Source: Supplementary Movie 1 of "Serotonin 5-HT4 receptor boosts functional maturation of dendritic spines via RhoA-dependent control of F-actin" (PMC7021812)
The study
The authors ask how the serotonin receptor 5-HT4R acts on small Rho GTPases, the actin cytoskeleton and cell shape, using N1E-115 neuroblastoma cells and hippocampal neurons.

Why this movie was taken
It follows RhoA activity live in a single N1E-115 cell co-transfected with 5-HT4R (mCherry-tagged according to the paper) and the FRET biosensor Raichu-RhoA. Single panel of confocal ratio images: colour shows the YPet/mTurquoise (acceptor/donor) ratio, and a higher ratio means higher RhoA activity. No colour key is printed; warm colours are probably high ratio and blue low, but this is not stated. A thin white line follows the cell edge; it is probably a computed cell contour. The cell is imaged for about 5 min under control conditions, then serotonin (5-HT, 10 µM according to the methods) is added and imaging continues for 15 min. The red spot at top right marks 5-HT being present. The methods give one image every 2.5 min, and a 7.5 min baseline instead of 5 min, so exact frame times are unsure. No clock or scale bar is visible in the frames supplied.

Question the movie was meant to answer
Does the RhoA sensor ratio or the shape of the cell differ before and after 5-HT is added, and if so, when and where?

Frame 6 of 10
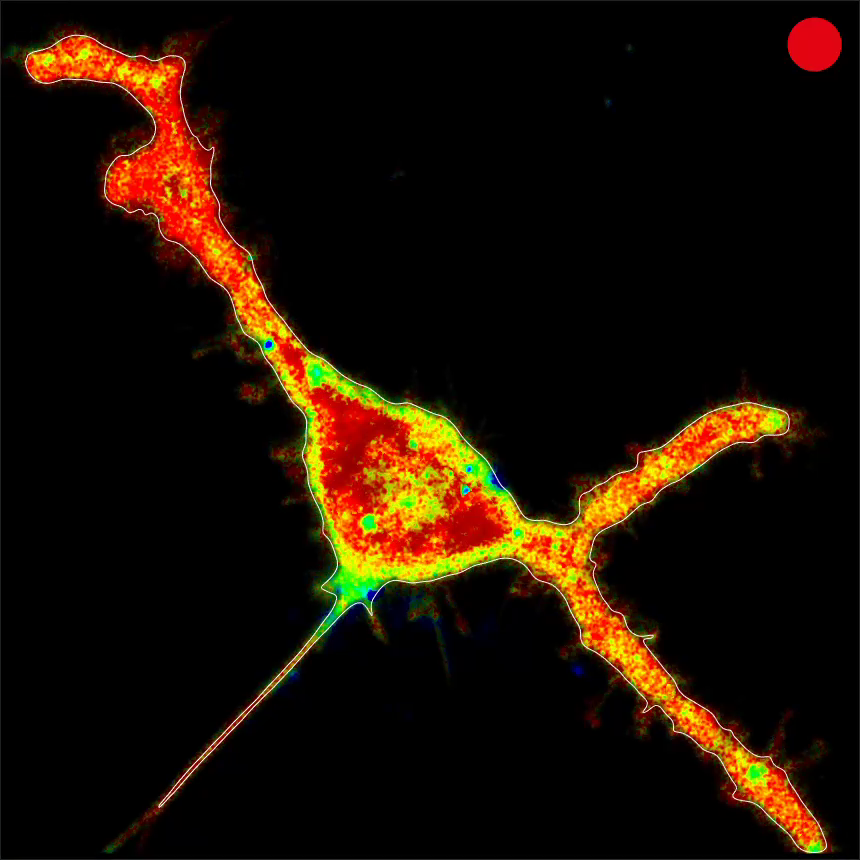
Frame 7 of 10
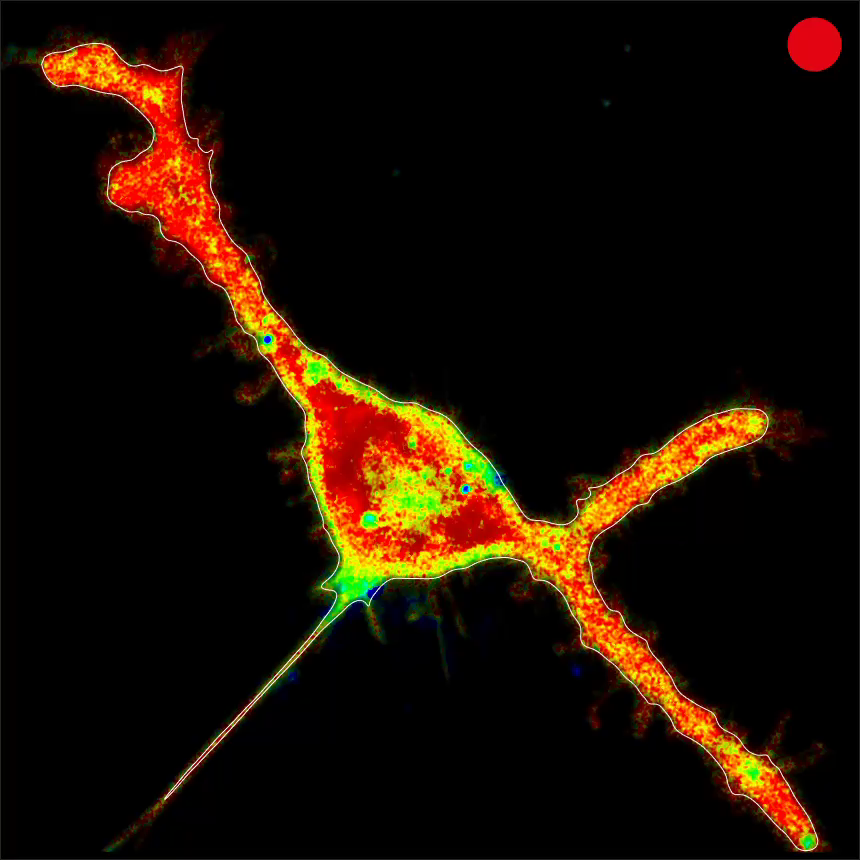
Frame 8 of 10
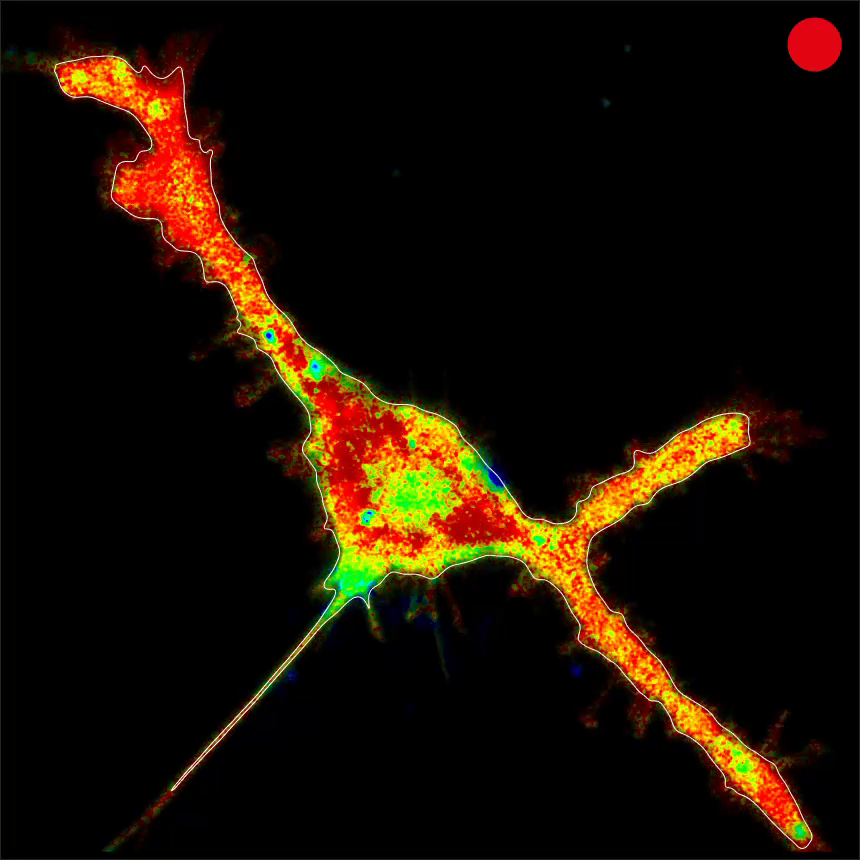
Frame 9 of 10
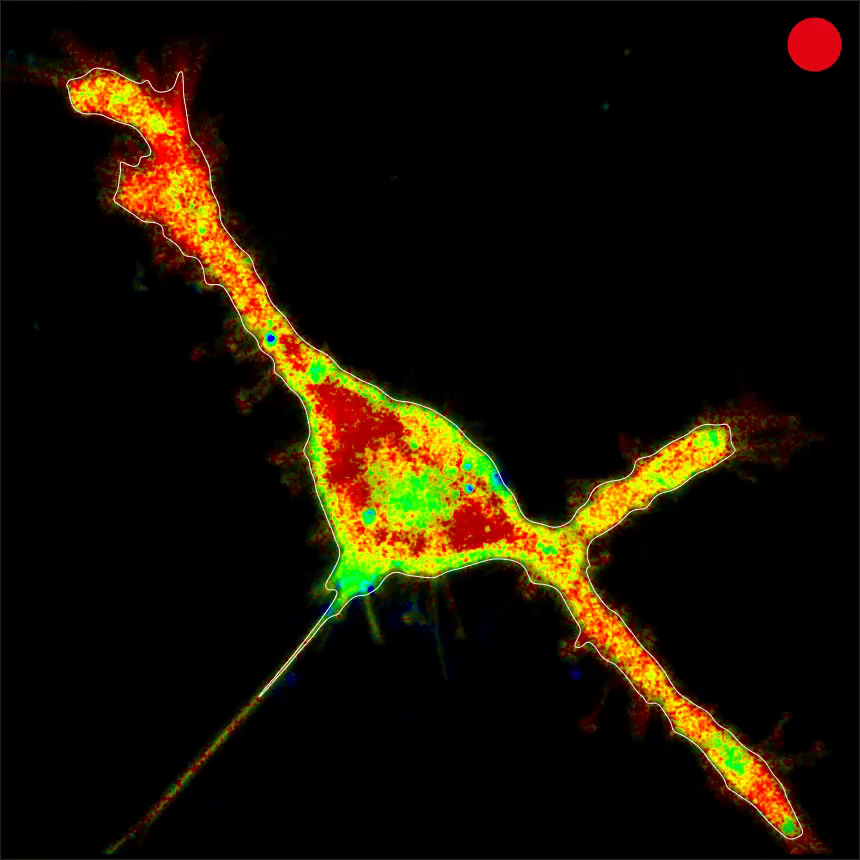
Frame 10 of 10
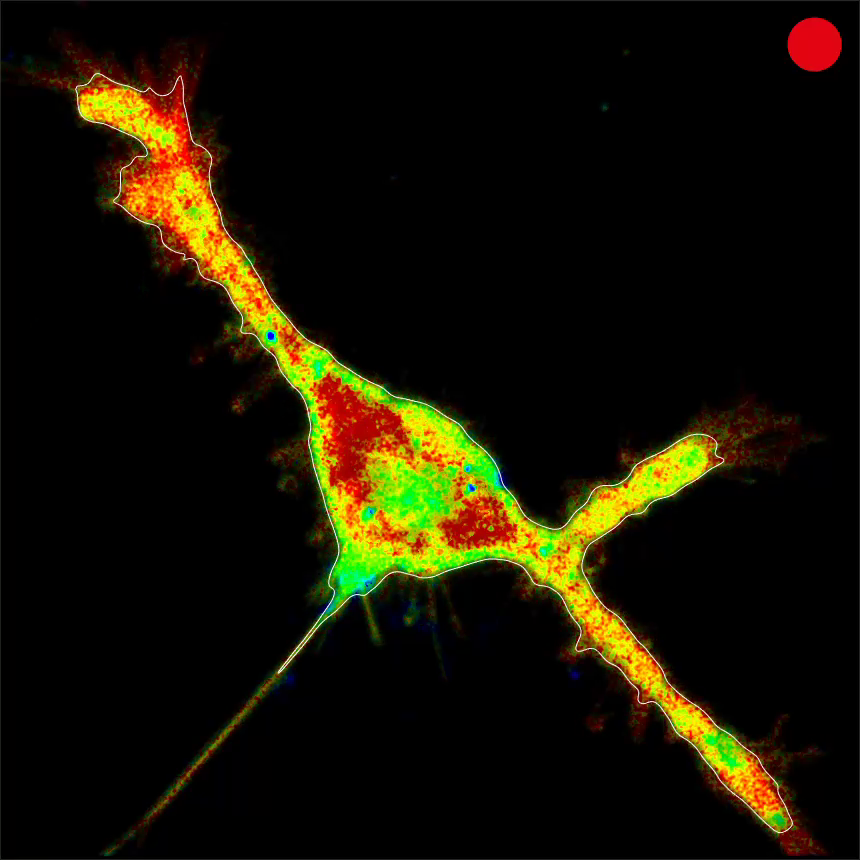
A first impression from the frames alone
Neurites keep retracting while the RhoA ratio falls. Seen: the neurite ratio rises in frame 5, peaks around frame 7 and eases through frame 10, while the tips withdraw in every interval from frame 6. The lower branch shortens faster in the last two intervals than at the peak. Known: active RhoA feeds ROCK and myosin, whose phosphorylation and filament assembly can outlast the GTPase signal. Inference: a transient RhoA pulse may switch the neurite into a self-sustaining retracting state through stored tension, weakened adhesions or microtubule loss. Bleaching may exaggerate the fall.

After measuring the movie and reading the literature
Neurites keep shortening while displayed RhoA signal falls
In one cell, all three thick neurites keep shortening for 7.5 minutes after the displayed RhoA signal peaks following serotonin, but the cell body's signal falls too and sensor drift is not excluded, so a self-sustaining retraction is not shown.

First, what could not be tested: there is no second cell, no vehicle movie, no raw donor and acceptor channels, and no myosin, ROCK or late-inhibitor test. Nothing here establishes a mechanism.

Seen: serotonin is added to one neuroblastoma cell. In 3 of 3 thick neurites the displayed RhoA ratio rises from frame 5, peaks around frames 6-7 and falls to frame 10, leaving 38% (broad), 21% (upper) and 66% (lower) of the rise in constantly occupied pixels. The end of the upper branch is back at baseline. All three withdraw in every interval through frame 10 by two length measures, and roughly two thirds of tip displacement follows frame 7. Fixed filopodia exclude stage drift. A dim membrane footprint remains, so it is the thick body that withdraws. Whether withdrawal speeds up after the peak depends on the measure: 8 of 9 late intervals by tip projection, 3 of 9 by path length. The reader's faster lower branch is therefore unsettled.

Uncertain: whether RhoA itself falls this much. The soma cools over the same frames; relative to it, the rise holds in 2 of 3 neurites and shrinks in 1. Bleaching was corrected by a line fitted before treatment, and receptor-less cells drift down by about 0.03 by 15 min. Against this, control drift after 7.5 min looks smaller than the fall here, and the Fig. 1e vehicle mean is flat. I infer a mixture in unknown proportion.

A self-sustaining switch is not needed. Serotonin remains and 2 of 3 neurites stay above baseline. A delayed ROCK and myosin response is the likeliest reading, about 55%. Speed follows the ratio of 2.5 min earlier better than the simultaneous ratio in 3 of 3 neurites by projection, but in 2 of 3 by path length, the broad process disagreeing. Only the upper branch favours a latched state. Endothelial cells show the lag directly: Rho inactivates before retraction is completed and myosin peaks minutes later.

The paper calls RhoA activation transient and says it initiates retraction. Fig. 1 contains this same cell, the late fall in the mean and contours at three times, but no length curve. Continued retraction is visible there but not stated. Movie 2 is the same pixels. What is left as new is small: one more cell with a known order of events.

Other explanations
1. RhoA is largely sustained and much of the fall is sensor or display drift (about 32%). FOR: soma falls over the same frames, its centre below baseline (1.063 to 1.026 proxy units, frames 4 to 10). Neurite minus rest-of-soma rise, frame 7 to 10: broad 0.024 to 0.023, upper 0.021 to 0.015, lower 0.038 to 0.043: held in 2 of 3, reduced in 1. Bleaching correction is a linear extrapolation from pre-treatment points. Receptor-less controls drift down about 0.03 by 15 min, and Rac1/Cdc42 sensors also drift down (Supplementary Fig. 2b,d, by eye). The Fig. 1e mean loses only about a fifth of its rise (by eye). AGAINST: between 7.5 and 15 min receptor-less controls drift only about 0.007-0.015 (by eye) against 0.018-0.029 here (uncalibrated); the Fig. 1e vehicle mean is flat; neurites fall by different amounts; the soma fall may be real deactivation or a shape change.

2. Self-sustaining retracting state (about 8%). FOR: upper branch keeps its speed by projection (19.4 px) while its displayed ratio falls to 21% of peak rise, or to baseline distally. AGAINST: 5-HT is still present; 2 of 3 neurites remain above baseline; broad process slows in the last interval by both methods; mean ratio during the upper branch's last interval is still raised; lag is sufficient. Tension, adhesion and microtubules were not imaged.

3. Shortening is a drift, focus or contour artefact (about 3%). AGAINST: two measures, five thresholds, fixed filopodia, three directions. The contour omits the dim residue, so it is the thick body that shortens.

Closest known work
Nearest: PMC11378911 (opened, passages): in endothelial cells Rho rises before retraction and inactivates before it is completed; myosin peaks minutes later. Same order of events, with myosin measured. Left as new here: only that one N1E-115 cell's neurites show a similar order after 5-HT, without a myosin readout.
PMC4857094 (opened, passages): thrombin RhoA/B/C FRET signal returns to baseline in 10-15 min; RhoC activation precedes resistance loss. No neurites.
PMC7710677 (opened, passages): fast positive and slow, delayed negative feedback in Rho contraction pulses.
PMC4549648 (opened, passages): NG108-15 growth cones; retraction coincides with raised RhoA. Close in cell type and readout; no lag in the passages read.
PMC3164175, PMC5641356 (abstracts in search only): GPCR/RhoA neurite retraction.

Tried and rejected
Stage drift: rejected (fixed filopodia). Loss of the bright tip from the ROI: rejected, a fixed common ROI gives the same peak and fall. Movie 2 as a repeat: rejected, same pixels. Acceleration after the peak: not kept, 8 of 9 late intervals by projection but 3 of 9 by path length. Lag correlation as proof: not kept, 3 of 3 by projection but 2 of 3 by path length. My earlier statement that all three neurites stay above baseline: withdrawn, the distal upper branch is at baseline. Path lengths at threshold 0.7 failed in several frames, and the upper-branch profile in a check failed; both discarded. Bleaching from raw intensity: not possible, displayed brightness is nearly saturated. Absolute ratios: not claimed.

